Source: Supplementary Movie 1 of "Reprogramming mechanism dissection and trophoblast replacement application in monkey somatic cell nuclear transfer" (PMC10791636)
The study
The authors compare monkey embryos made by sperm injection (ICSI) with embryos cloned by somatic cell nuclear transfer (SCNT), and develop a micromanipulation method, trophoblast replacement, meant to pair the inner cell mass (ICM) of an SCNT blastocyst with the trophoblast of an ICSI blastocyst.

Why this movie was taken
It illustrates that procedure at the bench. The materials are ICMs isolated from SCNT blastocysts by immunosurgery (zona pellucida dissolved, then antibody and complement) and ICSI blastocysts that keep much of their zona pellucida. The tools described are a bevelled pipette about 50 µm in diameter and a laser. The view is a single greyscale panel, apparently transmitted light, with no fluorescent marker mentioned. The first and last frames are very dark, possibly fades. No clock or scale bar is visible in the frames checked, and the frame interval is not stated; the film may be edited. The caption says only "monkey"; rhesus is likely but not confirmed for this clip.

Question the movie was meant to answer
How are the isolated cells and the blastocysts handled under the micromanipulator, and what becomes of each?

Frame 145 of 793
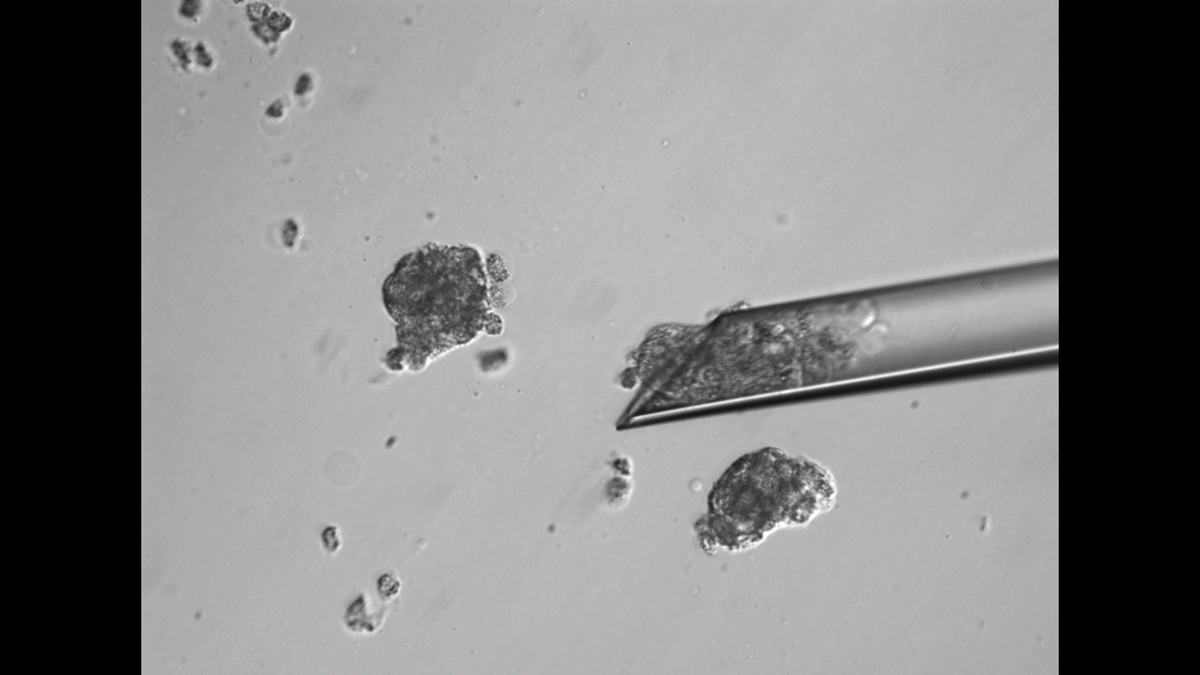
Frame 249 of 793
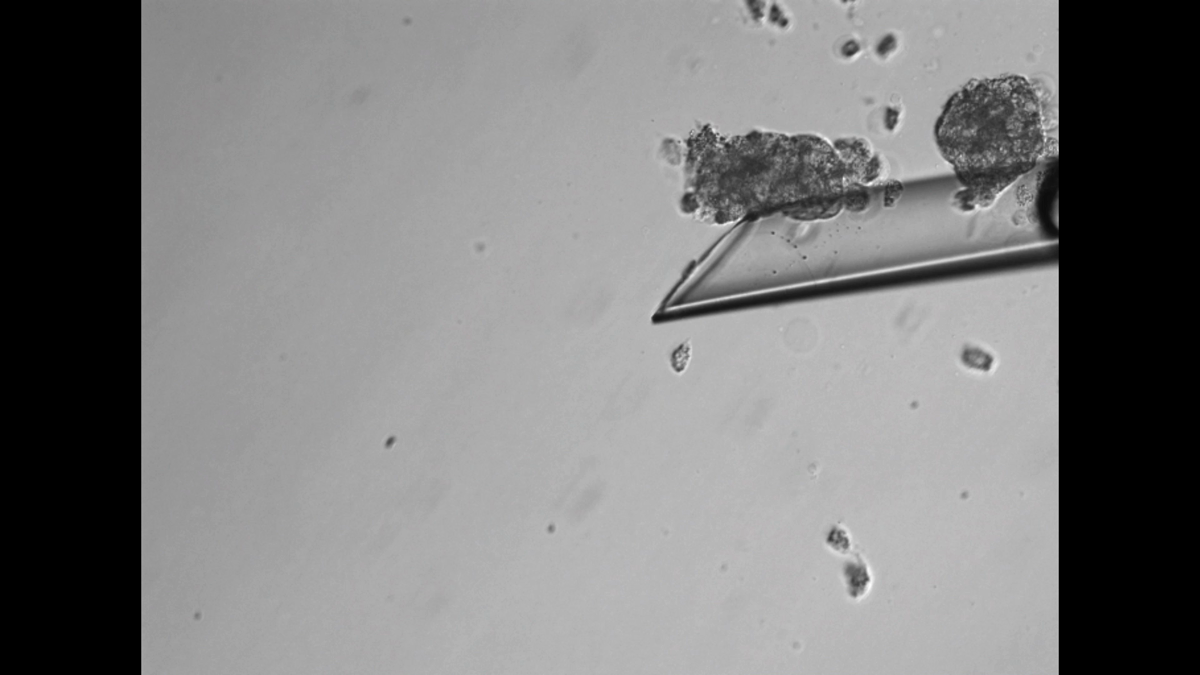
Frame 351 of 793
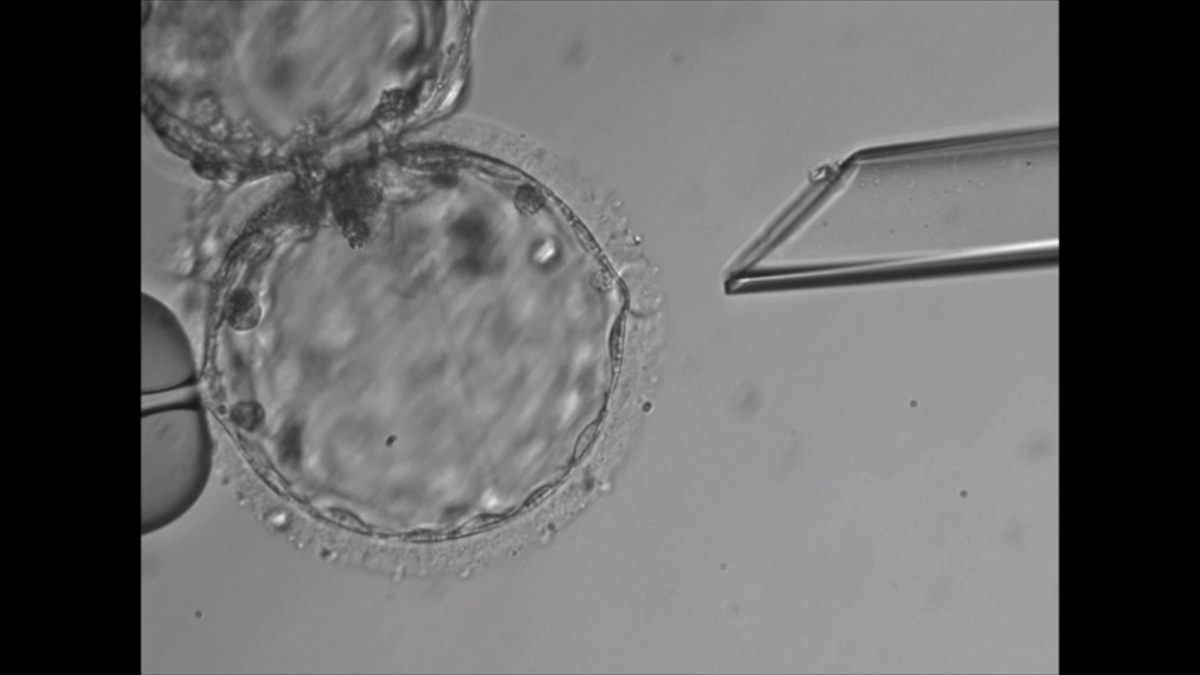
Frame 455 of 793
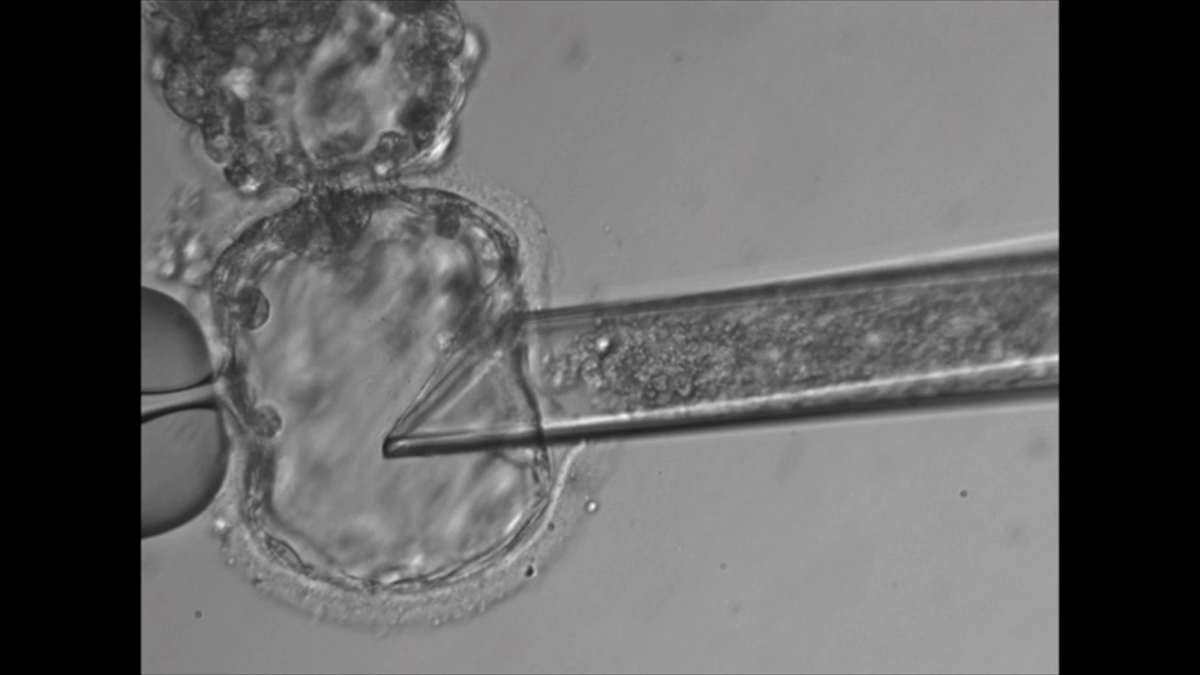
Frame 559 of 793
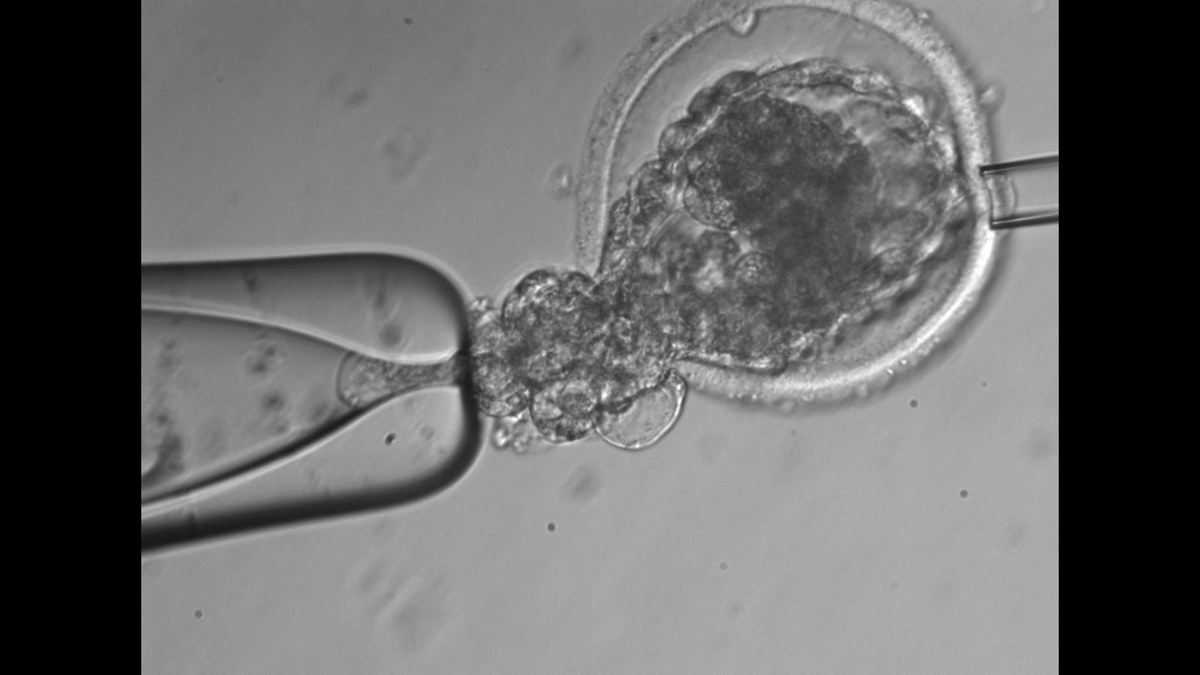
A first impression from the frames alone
Cells at the neck enter the cavity when the far wall is opened and are gone from it once the pipette is inside: a possible natural pressure gauge. Seen: at 340-351 the clump is a short, pointed tuft at the neck. At 363, as the trophoblast herniates at the zona hole about a quarter turn away, it has become a longer dark clump with a rounded, clear cell at its tip, hanging into the cavity. It stays there at 385-430 with the tip round. By 453-455, with the bevel deep inside, the neck tissue is flush with the wall again. Known: fluid and loose tissue move down a pressure gradient through an open passage. Inference: the neck is patent. Opening the wall lets the outer vesicle push fluid and cells inward, and the entering pipette raises cavity pressure and pushes them back. This favours one hatching embryo over two touching blastocysts, and it means recipient cells, possibly ICM, could be moved between compartments by the surgery itself. Focus change and rotation are weaker alternatives, because the cavity wall elsewhere keeps its focus between 351 and 363. The earlier notes do not mention this movement.

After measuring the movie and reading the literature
Embryo cells shuttle through zona opening during surgery
In the one half-hatched monkey blastocyst filmed, a small clump of cells at the zona opening moved inward once as the opposite wall bulged at a new slit, moved back once as the injection pipette was pushed deep, and then probably passed into the outer half as the new cells reached the pipette mouth.

This is one embryo and one sequence. No dye, pressure reading, cell marker or second embryo exists, and the one identity test I could run did not support the boldest step. What follows is limited to that.

The recipient is a blastocyst halfway out of its zona. Methods and Fig. 6a say its own ICM is deliberately allowed to hatch through a first laser slit while the cavity stays expanded. The outer vesicle and inner cavity therefore belong to one embryo, as the first reader inferred.

The paper does not describe what the neck does during surgery. In 8 of 8 source images from 301 to 353 a dark tuft has its tip 65-67 px below a landmark line, and it stays there in 3 of 3 images after a mark appears in the zona. In the single source step at 357-359 a clear bleb appears at the slit and the tuft drops to 89 px, with a clear round cell at its tip. Control cells keep area and sharpness, and the neck shows the largest loss of darkness of any tile in the field. This is movement, not focus. The outer wall then turns thick and lobed while cavity spacing falls only 2.5%. Fluid leaving the outer lobe would fit, but its volume could not be measured.

The clump ignores a first indentation (413) and a withdrawal (427). As the bevel goes deeper it retreats, from 83 px at 435 to 57 px at 457; the whole field deforms here, so traction is a fair rival.

Between 457 and 465, as donor cells reach the pipette mouth, the two largest losses in the field are at the clump and the two largest gains lie directly above, in the outer vesicle, while control cells stay still. This looks like passage through an open neck. Against it, total darkness falls 16%, loss exceeds gain, and a texture match failed at 465. I put crossing at about 65%.

The 'pressure gauge' is only partly supported: the directions fit flow, but the response is step-like and the cause is untested.

The nearest paper I opened, on mouse figure-of-eight blastocysts, has the two cavities and ICM herniation; others describe split ICM and second openings in human biopsy. What remains new is in-and-out movement during one operation. It does not challenge the cloning result: transfer controls and sequencing found no host ICM contribution. Dye in one lobe and a host-cell marker in several embryos would test it.

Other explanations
1. Focus change or rotation shows different cells (about 15% for entry; about 30% for crossing). For: the bevel deforms and tilts the embryo, sharpness falls from 443, dark total drops 16%, and the template test failed at 465. Against: at entry control-cell area and sharpness hardly change; at the crossing control cells are still and loss and gain sit on either side of the neck.
2. Two touching blastocysts (under 5%). For: two rounded cavities in contact. Against: Methods, Fig. 6a, dark mass consistent with the hatched ICM in the outer part.
3. Mechanical traction on an attached plug with no luminal flow (about 20% as main cause; more likely for the retreat than the entry). For: A-B spacing 170 to 159 px at entry; the whole field deforms at 435-443. Against: the pipette touches nothing at entry, and the indentation at 413 does not move the clump.
4. Contraction or laser heating at the neck (about 5%). The slit is a quarter turn away; the tip was unmoved in 3 of 3 images after the zona mark.
5. Editing artefact (under 3%). Repeated frames exist, but landmarks match across the steps.

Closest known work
Nearest opened: PMC5383253 (opened, passages): mouse 8-shaped blastocysts with two blastocoels divided by the zona; discusses collapse and ICM herniation through the hole. Same anatomy; what is left as new is cells stepping in and back out at the neck within one operation, seen in 1 embryo.
PMC13025827 (opened, passages): human blastocysts with ICM herniated through one laser opening and a second opening for biopsy; all collapsed after biopsy and re-expanded. Same two openings; no neck movement in the passages read; its supplementary videos could not be viewed and might show it.
PMC4682972 (opened, passages): mouse 8-shaped hatching, OCT4-positive masses in both blastocoels in 12.5% (39/312), scattered ICM at the opening. Shows neck cells can be ICM; fixed embryos.
PMC10791636 (source, opened): same embryo and geometry, movement not described.
PMC5760060 and PMC9216213: abstract openings only, not opened.

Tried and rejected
Outer-vesicle area: cut off by the image edge. Outline roughness: picked up zona and pipette, discarded. Single-landmark registration: roof displaced under the bevel, so two landmarks were used. Left-cell tracking fails after 465, and the injected ICM enters the cavity region from 481, so later cavity counts are not used. Rotated-template identity test: control image 451 matched, 465 and 473 did not; it does not support same-clump identity, and a clump that deforms in a neck could fail it too. Thresholds 65, 72 and 80 give the same direction at entry and crossing. The section after 521 cannot show the fate of this clump. Literature searches returned overlapping papers and none described the event; they cover open-access titles and abstracts only.

